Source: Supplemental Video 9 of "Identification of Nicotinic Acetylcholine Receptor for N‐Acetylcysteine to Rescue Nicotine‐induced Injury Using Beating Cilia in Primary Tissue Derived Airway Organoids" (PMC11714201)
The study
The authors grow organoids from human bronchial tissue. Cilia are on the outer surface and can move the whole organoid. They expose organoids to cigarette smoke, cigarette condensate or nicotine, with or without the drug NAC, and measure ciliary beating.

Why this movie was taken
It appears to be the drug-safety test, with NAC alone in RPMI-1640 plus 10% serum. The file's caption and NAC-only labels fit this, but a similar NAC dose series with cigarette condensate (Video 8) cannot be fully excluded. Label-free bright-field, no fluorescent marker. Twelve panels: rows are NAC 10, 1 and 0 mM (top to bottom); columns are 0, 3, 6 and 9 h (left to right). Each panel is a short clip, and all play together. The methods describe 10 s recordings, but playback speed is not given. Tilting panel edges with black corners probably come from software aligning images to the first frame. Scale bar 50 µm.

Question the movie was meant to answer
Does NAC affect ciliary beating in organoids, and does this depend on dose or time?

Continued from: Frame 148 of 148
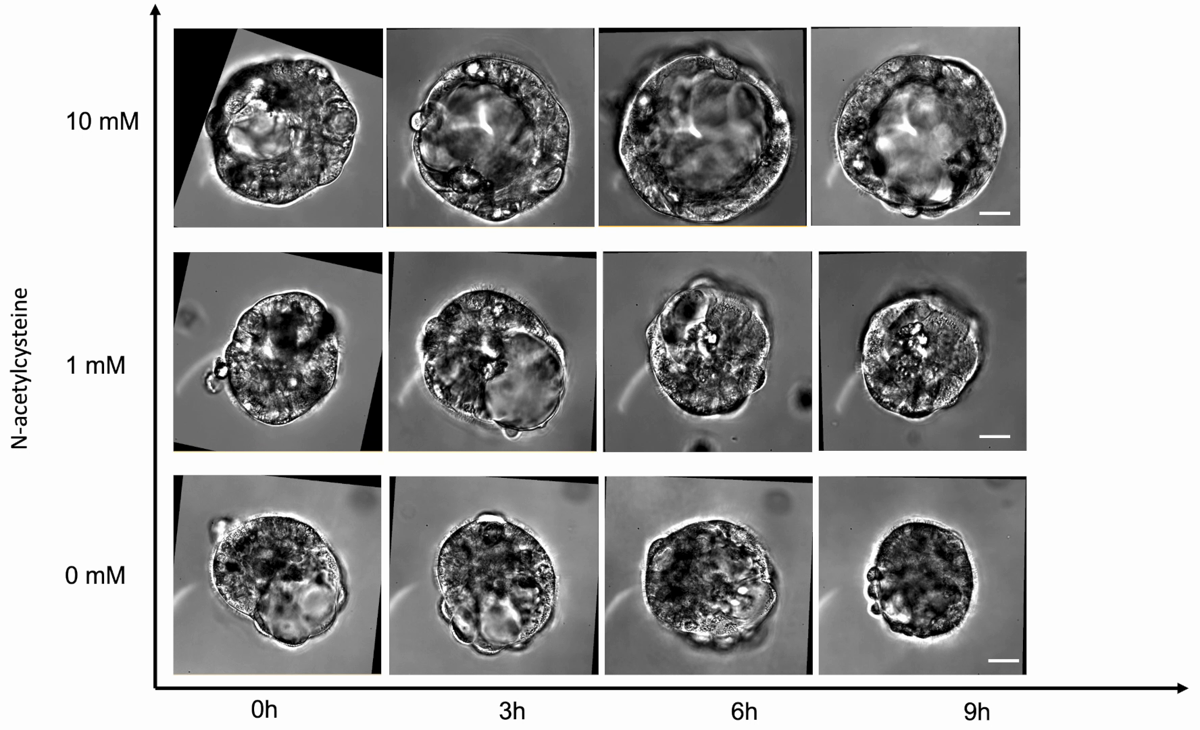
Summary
These human bronchial organoids carry cilia on their outer surface. Dynein-driven beating pushes on the medium, and junctions can pass uneven thrust to the whole ball, which turns only while something drives it. Twelve panels, labelled 0–9 h, play together; playback speed is unknown, so I time events by frame.

Cilia beat on all twelve organoids from frame 1 to 148, as patchy bands along the outer border that change shape with nearly every new image and keep their places. The 10 mM, 0 h organoid also turned as a rigid body by about 17°, from a tilt of 2° at frame 1 to 7° at 40, 9° at 61, 16° at 120 and 19° at 148, with small changes of pace but no stop. The 1 mM, 0 h ball turned by about 12° and the untreated 0 h ball by 6°, in the same sense. Ciliary torque is the likeliest driver. The 3–9 h organoids turned by about 4° or less although their rims kept beating. All borders stayed continuous.

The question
The movie shows that NAC alone does not stop ciliary beating: rims move at 10, 1 and 0 mM and at 0, 3, 6 and 9 h throughout frames 1–148. The paper's Video 8 shows what loss looks like: with cigarette condensate and no NAC, rim motion shrinks at 3 h and is gone at 6 and 9 h. Nothing like that happens here, which supports the caption's claim of no apparent side effect.

It does not show that beating is unchanged. Only about half the frames are new images, so beat frequency cannot be read, and each condition has one organoid. Rotation cannot stand in for frequency: it reports imbalance and drag, and it falls with time even at 0 mM (6°, 4°, 2.6° and 1° at 0, 3, 6 and 9 h).

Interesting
1. Beating and turning come apart. The 10 mM, 3–9 h balls beat but turned by about a degree or less. Healthy nasal spheroids likewise either spin or beat without spinning (PMC5364668). I am confident of the observation; opposed stroke directions or dish contact are guesses. Mapping stroke direction around the ball, with tracer beads, would test them.

2. The moving share of the visible rim was smaller with NAC at 3–9 h (about 19–31%) than without it (44–47%), though about equal at 0 h in the 1 and 0 mM balls (42%). This could be fewer active ciliated cells, or only focus, orientation and a stretched wall. Confidence is low. High-speed imaging through several focal planes of replicate organoids, followed by acetylated-tubulin staining, would decide.

3. Large pale cavities fill the 10 mM organoids at 3–9 h, though a light streak fixed in the field adds to their brightness. With the apical side outward, inward fluid absorption could inflate them, perhaps altered by NAC. Confidence is low, because size already differed at 0 h and panels may show different individuals. Following the same organoids over time, with amiloride to block sodium uptake, would test this.

